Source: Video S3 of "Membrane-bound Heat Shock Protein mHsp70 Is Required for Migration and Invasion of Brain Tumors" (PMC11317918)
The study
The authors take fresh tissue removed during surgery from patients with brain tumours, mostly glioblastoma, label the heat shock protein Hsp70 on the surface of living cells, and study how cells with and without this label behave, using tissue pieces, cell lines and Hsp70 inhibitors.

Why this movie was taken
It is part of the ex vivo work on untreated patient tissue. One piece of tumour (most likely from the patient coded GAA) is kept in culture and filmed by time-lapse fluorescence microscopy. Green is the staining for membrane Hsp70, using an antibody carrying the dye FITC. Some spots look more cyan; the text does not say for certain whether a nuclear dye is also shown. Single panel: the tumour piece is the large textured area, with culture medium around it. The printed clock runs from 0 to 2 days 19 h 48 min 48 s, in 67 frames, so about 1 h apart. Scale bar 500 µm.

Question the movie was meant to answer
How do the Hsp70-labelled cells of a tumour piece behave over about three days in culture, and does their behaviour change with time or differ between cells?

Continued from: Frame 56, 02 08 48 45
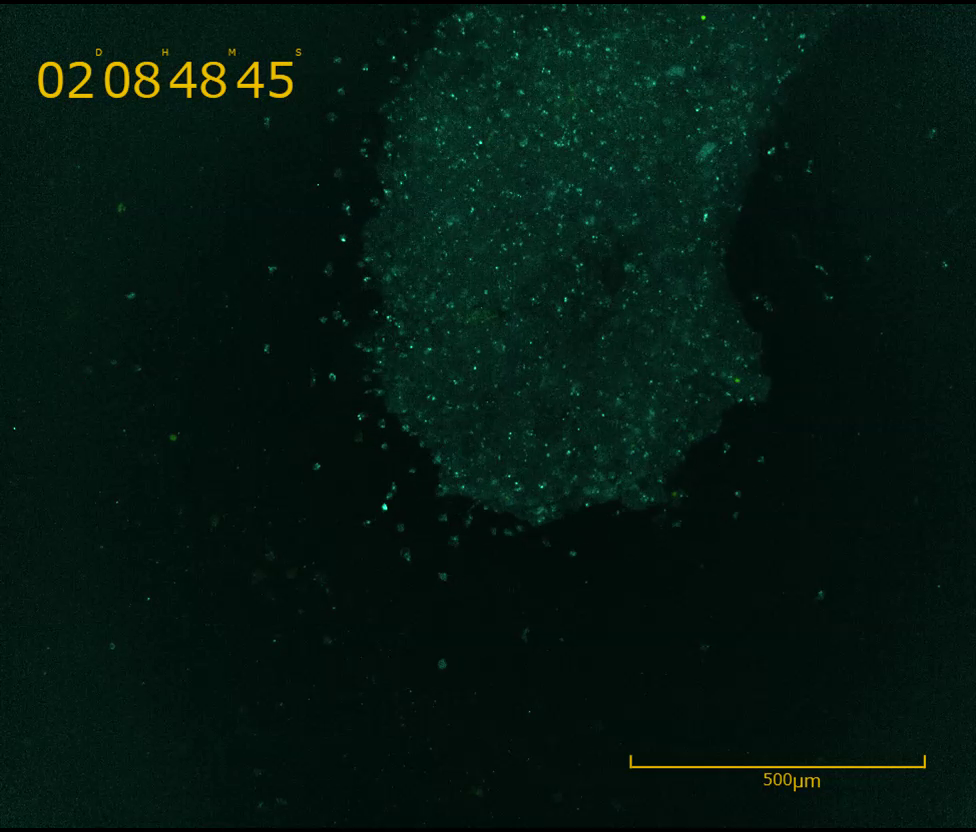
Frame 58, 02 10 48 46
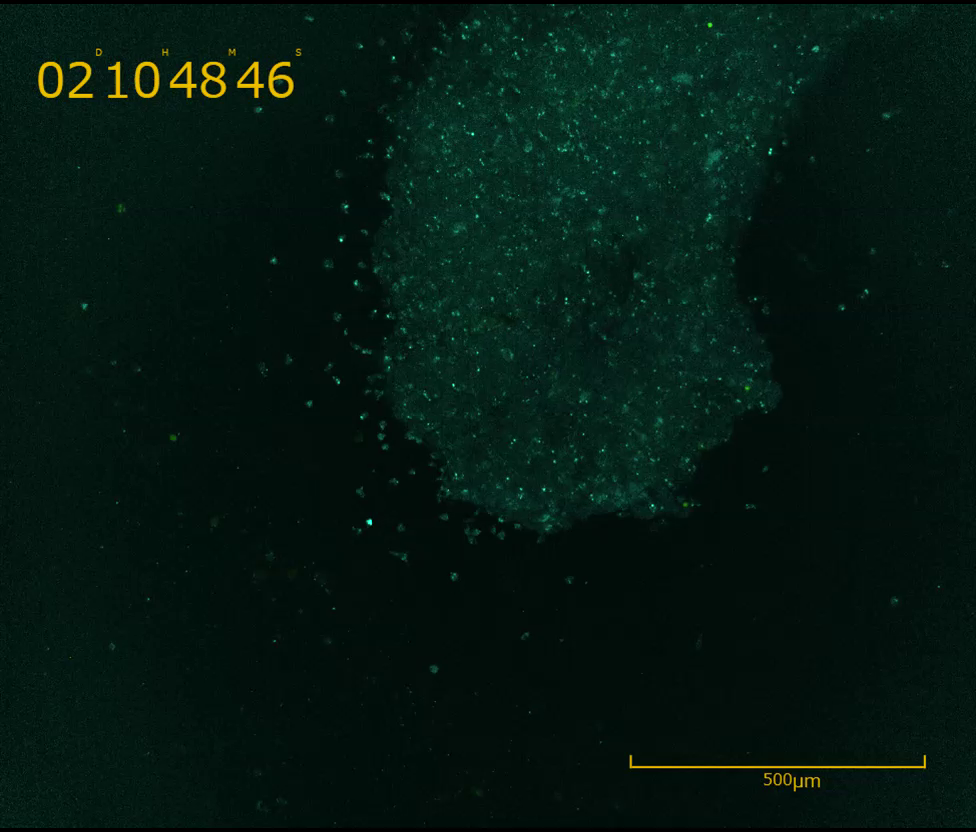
The fragment keeps sliding while its emigrants move independently, some much faster than before. Upper, interior, flank and most lower tissue landmarks shift about 12 to 18 µm away from the lobe side and toward the lower end, fairly steadily at 6 to 9 µm per hour, but the lower margin nearest the lobe side lags at only about 5 µm. That favours slipping on the support with some bending, and partly reverses the lower end's early retraction. A bright body detached from the lobe-side flank stays put, so its gap widens because the tissue leaves it.

The bright crawler off the lower margin heads outward against this shift, about 30 µm in the first hour and 10 µm in the second: a burst, then a near-pause. An isolated body on the opposite side apparently covers about 90, then 45 µm. If it is one cell, it outpaces the average of patient-derived glioblastoma cultures in other work, roughly 20 to 40 µm per hour on a coated surface [PMC12367852]; an immune cell is possible, but an average does not exclude fast tumour cells.

The clear Hsp70-labelled cells in the tissue are carried passively. The upper and flank ones stay bright, and the lower corner cell brightens further as its tip keeps moving, again probably by refocusing.

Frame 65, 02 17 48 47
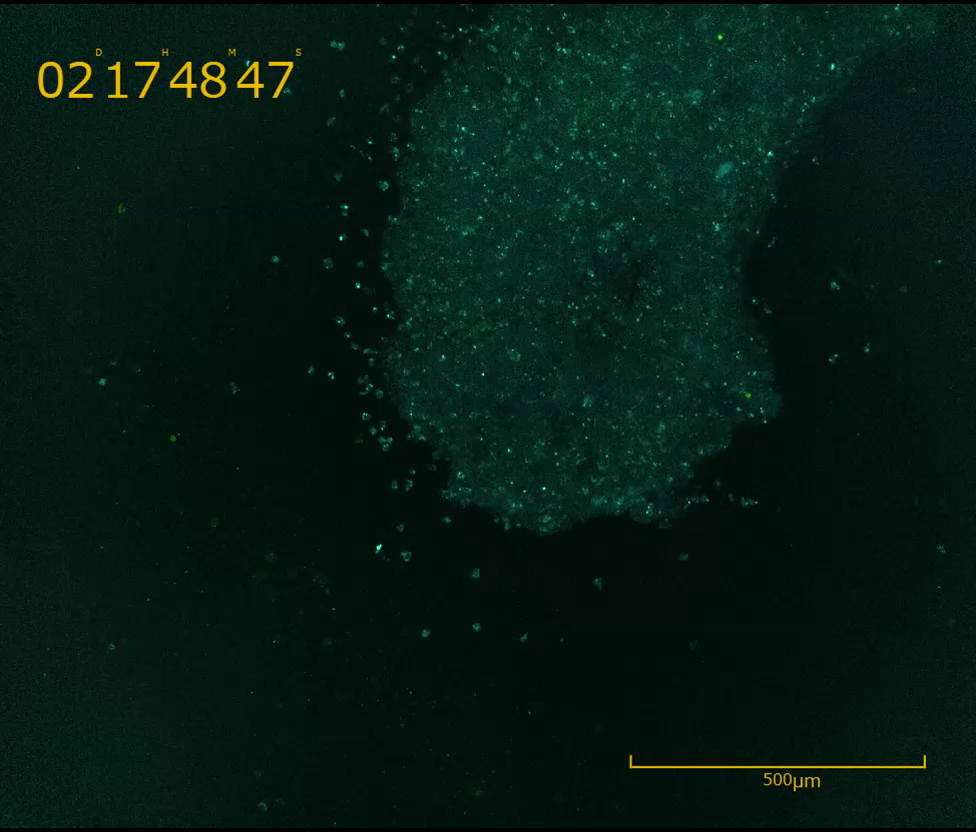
The fragment's slide stops and then resumes as a late lurch. For about six hours it mostly hovers, edging back slightly toward the lobe side and then recovering. In the last hour its upper and interior tissue shifts roughly 15 to 18 µm away from that side and toward the lower end, and the lower part only 5 to 8 µm. Shed bodies stay fixed, so bending or rotation joins any slipping. Sudden loss of adhesion or cell traction may release it.

The emigrants keep their own timing. The bright crawler lingers about three hours, advances some 40 µm over the next two, then nearly pauses. One body well below the margin seems to return about 60 µm toward the tissue. An isolated lobe-side body, if one cell, winds 25 to 85 µm per hour, netting only 130 µm: search-like movement, perhaps microglial or immune.

The upper and flank Hsp70-labelled cells stay bright and ride along. The lower corner cell does not fade out: it is at its brightest for many hours at 12 h 48 min on this day and gone one hour later, while the tip of tissue that held it remains in view. Sudden detachment fits this best, though lysis of the cell or an abrupt loss of focus could look the same.

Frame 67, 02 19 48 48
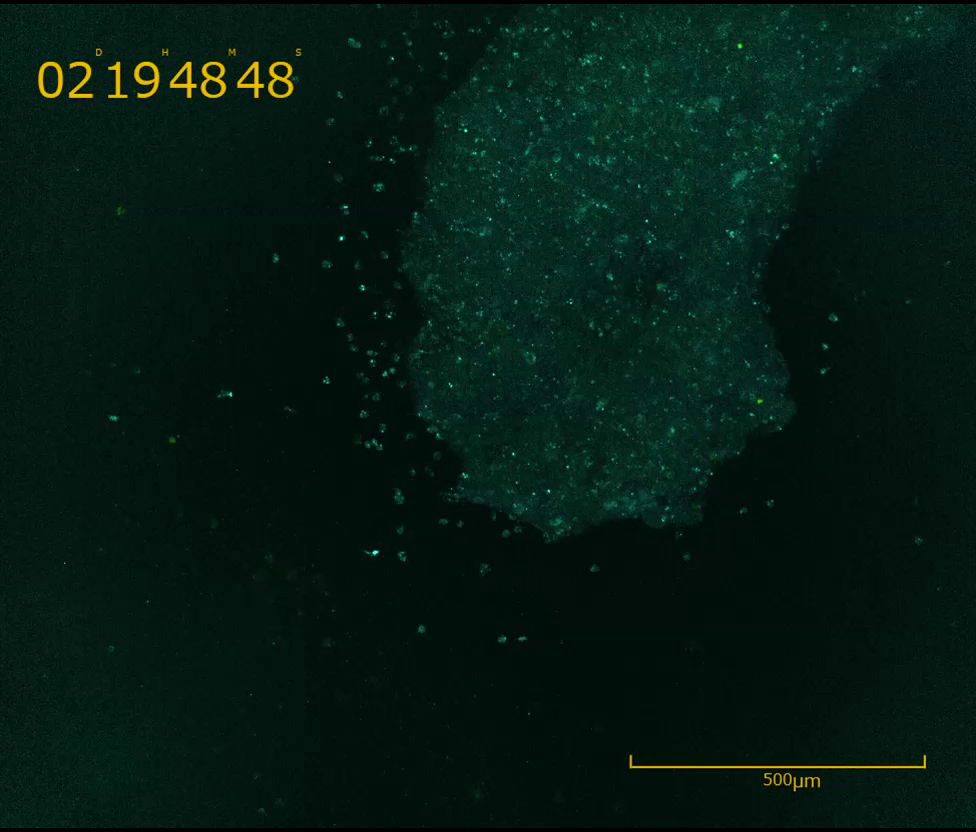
The fragment's late lurch grows into sustained, accelerating movement while its emigrants stay on their own anchorage. Upper tissue shifts 30 to 35 µm and the flank and lower margin about 20 µm, away from the lobe side and toward the lower end, faster in the second hour. So this was not a one-hour slip; gradual loss of adhesion or cell traction fits better. Halo cells beside the lobe-side margin hardly move, so their gap widens because tissue leaves them: they probably adhere to the substrate.

Migrants stay individual. The isolated lobe-side body turns and covers about 47, then 34 µm; one below the margin crawls some 50 µm toward a neighbour; the bright crawler barely advances but elongates, typical of a cell extending protrusions.

The upper and flank Hsp70-labelled cells remain compact and bright, again carried passively. Across the movie, no clearly labelled cell visibly emigrates, though viability and weak Hsp70 on migrants remain untested.

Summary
The system is a living human brain tumour fragment, without blood flow, whose cells pull on, remodel and leave cut tissue. During the first 12 h the fragment compacts and bends: its lower end retracts, a small hole at the margin closes and the side lobe swings upward and outward, probably as stored tension relaxes and cells contract. Small bodies gather just outside the margin from about 12 to 14 h, and one is already crawling by 14 to 17 h. By 29 to 34 h one moves outward at 20 to 25 µm per hour on average, in bursts, then turns back, while shed bodies stay fixed. By 44 to 56 h the emigrants form a thin halo reaching about 250 µm, with pauses and turns. From about 53 h, and in a late lurch after 65 h, the tissue slides and bends away from its lobe-side halo, whose cells largely stay in place. The most distinctly FITC-bright cells remain compact and ride passively with the tissue; several brighten or fade, often as the tissue shifts, so focus probably contributes.

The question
Partly answered. The movie shows two behaviours. The few distinctly FITC-bright cells that can be followed do not visibly crawl out: the corner cell rides with its tip, dims and recovers more than once, then vanishes within one hour at about 61 h while bright, perhaps by detaching; the interior cell dims gradually from about 14 h and is still faintly visible a day into the movie; the upper cell, which enters the field at 19 to 23 h, and the flank cell remain in the tissue to the end. The other bodies leave from about 12 to 14 h, and the halo grows through 34, 56 and 67 h. The emigrants' Hsp70 status is unresolved. If their spectrally different signal includes FITC, labelled cells do become motile over time; if it is another dye or autofluorescence, they need not. Hourly frames also favour cells that stay put: in the companion one-hour movie of glioblastoma tissue (Video S1), some tracked Hsp70-positive bodies end roughly 30 to 50 µm from where they started, and such cells would be hard to follow here inside crowded tissue. One fragment, without viability or identity markers, cannot decide.

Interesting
1. Delayed departure. The brightest body at the lower margin on the lobe side can be followed from the start: it rides with the tissue, sits nearly still from about 12 to 45 h, separates slowly, then crawls out from about 53 h and is elongated at 67 h. Motility may need activation or loosening of matrix. High confidence in the track, low in the cause. Test: film every 5 min with a live tracker, with and without protease or Hsp70 inhibitors.

2. Granular emigrants. Early points give way to 10 to 15 µm bodies holding brighter specks, coarse patches appear in the tissue, and weakly labelled specks appear beside the interior FITC-bright cell as it dims. Microglia or macrophages may be engulfing debris, dying cells or antibody through Fc receptors. Low to moderate confidence. Test: isotype-FITC control, Fc block, lysosomal dye, then staining for IBA1, CD45 and tumour markers.

3. Tissue leaves its halo. By 67 h the lobe-side margin has withdrawn roughly 100 µm from its 34 h position while neighbouring emigrants stay put. Emigrants may grip the substrate better than the fragment, or the fragment's own contraction may detach it. High confidence in the movement, low in its cause. Test: traction-force imaging with myosin or integrin inhibitors.

